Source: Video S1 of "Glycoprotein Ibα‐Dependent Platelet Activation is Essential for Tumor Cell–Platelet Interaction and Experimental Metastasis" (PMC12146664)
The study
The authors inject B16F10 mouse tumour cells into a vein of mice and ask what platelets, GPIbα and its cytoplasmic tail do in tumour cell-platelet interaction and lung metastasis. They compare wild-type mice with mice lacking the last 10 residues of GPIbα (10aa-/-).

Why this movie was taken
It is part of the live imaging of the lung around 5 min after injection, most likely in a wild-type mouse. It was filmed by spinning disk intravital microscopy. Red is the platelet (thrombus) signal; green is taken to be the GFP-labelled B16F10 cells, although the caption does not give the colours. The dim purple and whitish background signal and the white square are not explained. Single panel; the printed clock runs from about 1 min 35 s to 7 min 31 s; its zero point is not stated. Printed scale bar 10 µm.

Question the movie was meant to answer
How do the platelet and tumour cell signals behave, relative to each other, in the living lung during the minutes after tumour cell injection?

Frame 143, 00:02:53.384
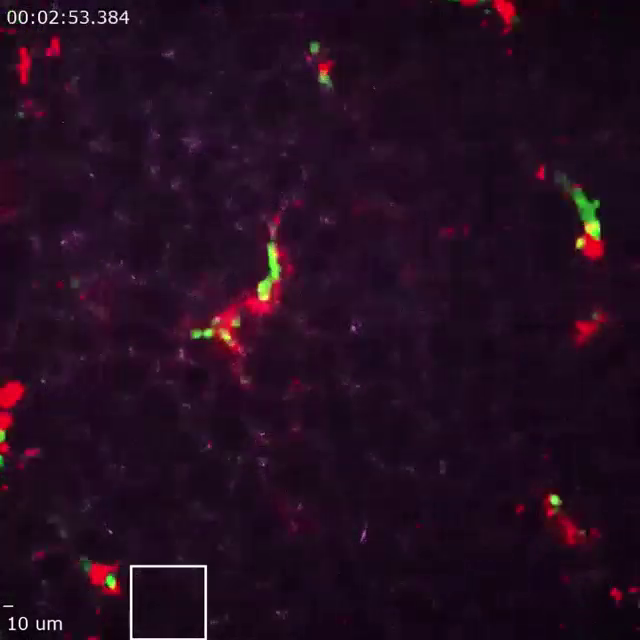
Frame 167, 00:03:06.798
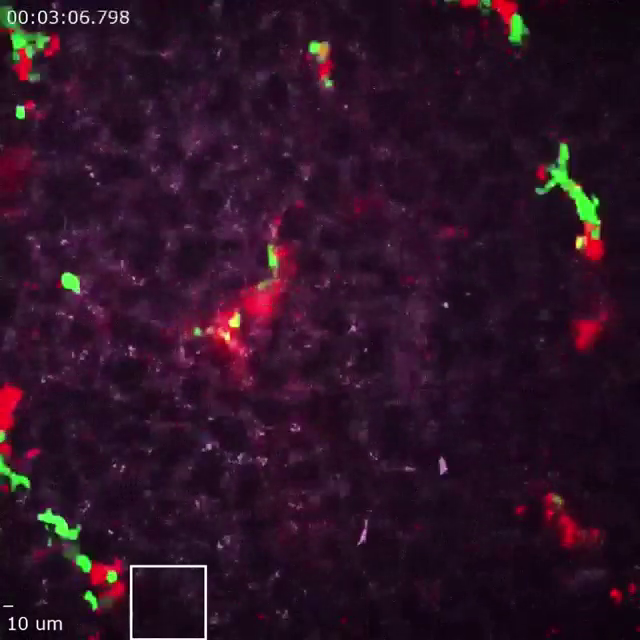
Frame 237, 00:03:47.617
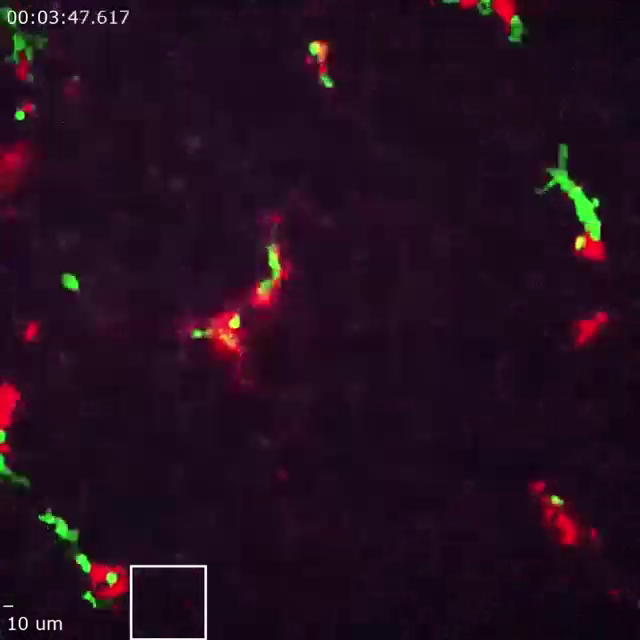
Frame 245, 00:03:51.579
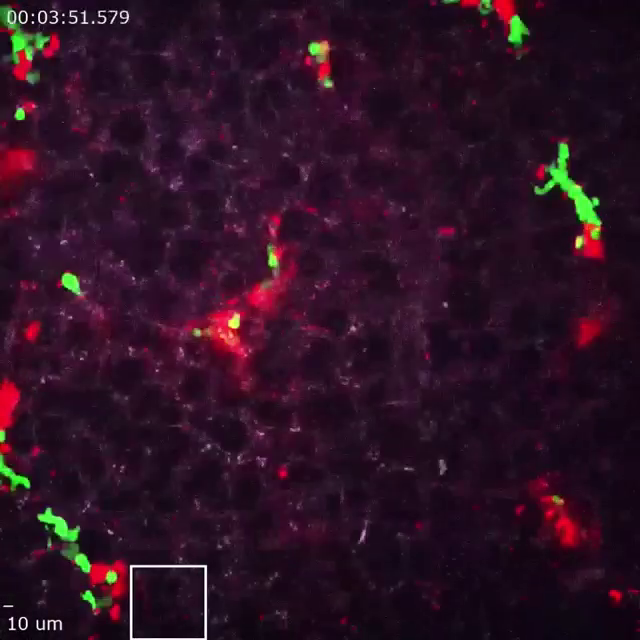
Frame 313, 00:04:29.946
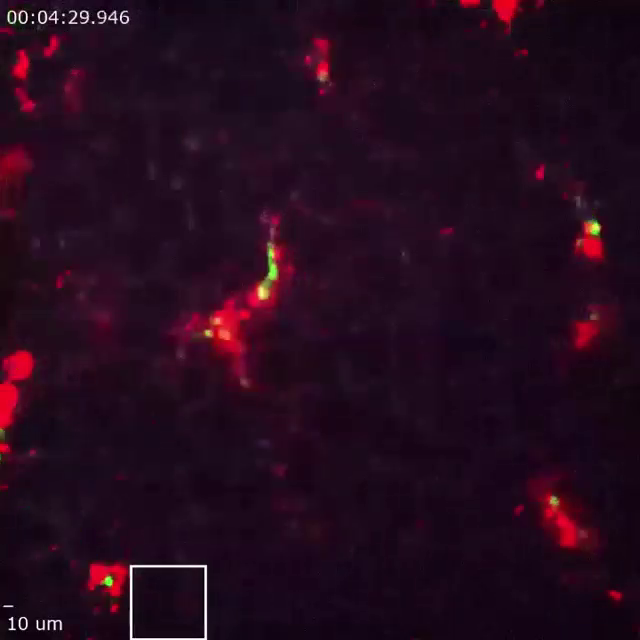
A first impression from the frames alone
Platelet clumps repeatedly grow in place, break loose as whole units and lodge at the next tumour-occupied site. Seen: three compact clumps build up, shift about 25-35 µm at roughly 2:52, 4:14 and 7:07, keep their compact form and stop against platelets beside tumour material, while the surrounding tissue stays put. Thrombi at tumour sites therefore enlarge by catching micro-emboli as well as by local capture of platelets. Inference: drag on the growing clump overtakes its adhesion, and tumour-occupied segments act as traps. The authors' square surrounds the third site, so they probably noticed that event; the repetition and the shared pattern may be less recognised.

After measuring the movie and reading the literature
Platelet clumps slip and re-lodge in tumour-seeded lung
In one movie of a live mouse lung minutes after melanoma cells were injected, three growing platelet clumps each slid about 20-40 µm as a unit within seconds and then stayed put, next to or on platelets already there; what moved and stopped them was not tested.

What could not be tested comes first. There is no flow tracer, z-stack or labelled platelet, and the 10aa-/- 5 min movie was not identified among the five movies opened. Cause, depth and genotype dependence therefore remain open.

When B16F10 cells enter the mouse lung they lodge in small vessels and platelets pile onto them within minutes. Fig. 2G shows the same field labelled WT at 5 min, which settles the movie's identity. Within this one movie the piles are not all fixed.

Three of three named clumps grow at one spot and then move. The first, at the left edge, grows to about 795 px and slides about 19 µm onto the clump below. The second, higher on the same edge, grows to about 600 px, slides about 32 µm and stops on the first. The third, in the authors' unexplained square, grows to over 1,100 px, creeps about 13 µm, slides a further 22 µm in about 2 s and stays beside the lower-left mass. One pixel is about 1 µm.

Each has an intermediate position, and tissue beside each moved 0.2 px or less in a test that recovers 20 px. The whole-field scan found no other large paired loss and gain, though small hits were not followed up. Area is steady only in the third event; the first two vary, partly because they merge and are clipped by the image edge. Growing clumps that stayed put were not counted.

The interpretation is partly supported. That drag overcame adhesion is untested; pressure pulses or contraction towards the neighbouring mass could also act. The idea that tumour-occupied segments are traps holds for two of three landings (16-18 px from static tumour signal); the second clump lands 41 px away, on platelets. Two events share a vessel, so there are two sites.

Green signal is on two of three clumps after landing, but on none above threshold before the slide. Carriage of tumour fragments is therefore a suggestion only.

Five other movies gave no events, but they look like 6 h recordings and do not serve as controls.

The text and supplement passages read, and Fig. 2G, do not describe moving clumps. The nearest paper opened, PMC5333841, images live arrest of melanoma cells with platelet-dependent aggregates; PMC2009708 shows tumour-platelet emboli in fixed lung. Embolisation of unstable thrombi is textbook knowledge. What is left as new is three live examples in one movie: a real observation, a probably ordinary mechanism.

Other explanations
1. Depth switching (one clump leaves focus, another enters). For: single plane, respiratory flicker, no z-stack, areas not steady in events 1 and 2. Against: an intermediate position in 3 of 3 and a continuous path in event 3. About 7%.
2. Tissue shift or drift. Against: 0.2 px or less of local movement, with a test that recovers 20 px. Under 2%.
3. Contraction pulling the clump towards the neighbouring mass. For: creep before event 3's slide, movement towards a mass, apparent area loss after event 1 (also explained by edge clipping). Against: event 3 slides about 22 px in about 2 s with no loss of area and no visible tether. Not tested. About 18%.
4. Ventilator or heart-beat pressure pulses nudging a plug in a nearly stagnant vessel. For: ventilated lung, short steps. A variant of flow that the movie cannot separate. About 10%, overlapping.
5. Splice or repeated-frame artefact. Some kept frames are near-duplicates (23 pairs), but the clock and the rest of the field are continuous. Under 2%.

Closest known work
PMC5333841 (opened by search terms), nearest in method: live lung imaging of melanoma arrest and platelet-dependent aggregates. Same model family and minutes-scale arrest; the live label is tumour cells, and the passages read do not report platelet clumps moving again.
PMC2009708 (Kinjo 1978, opened by search terms): fixed rat lung; tumour-cell emboli with platelet aggregates in small arteries, arterioles and capillaries. Same setting, no live motion; 'detachment' there is of endothelial cells.
Not opened, seen only as search entries: PMC5576334, PMC2853564, PMC8271579: thrombus stability or embolism in other settings.
General knowledge: unstable platelet thrombi embolise under flow.
Left as new: three live examples, in one movie, of platelet clumps changing place within a tumour-seeded lung.

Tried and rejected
Depth switching, drift and splicing: judged unlikely. Lodging at tumour-occupied sites in all three events: came out against, 2 of 3. Carriage of tumour signal before the slide: came out against, 0 of 3 above threshold; only a whitish patch (event 2, frames 281-283) and a faint spot (event 3, frame 551) were seen. Area conservation: holds in 1 of 3. Scan of five other movies: 0 of 5, but none is an identified 5 min movie, so this says nothing about genotype or time. Small scan hits in the main movie were not followed up.

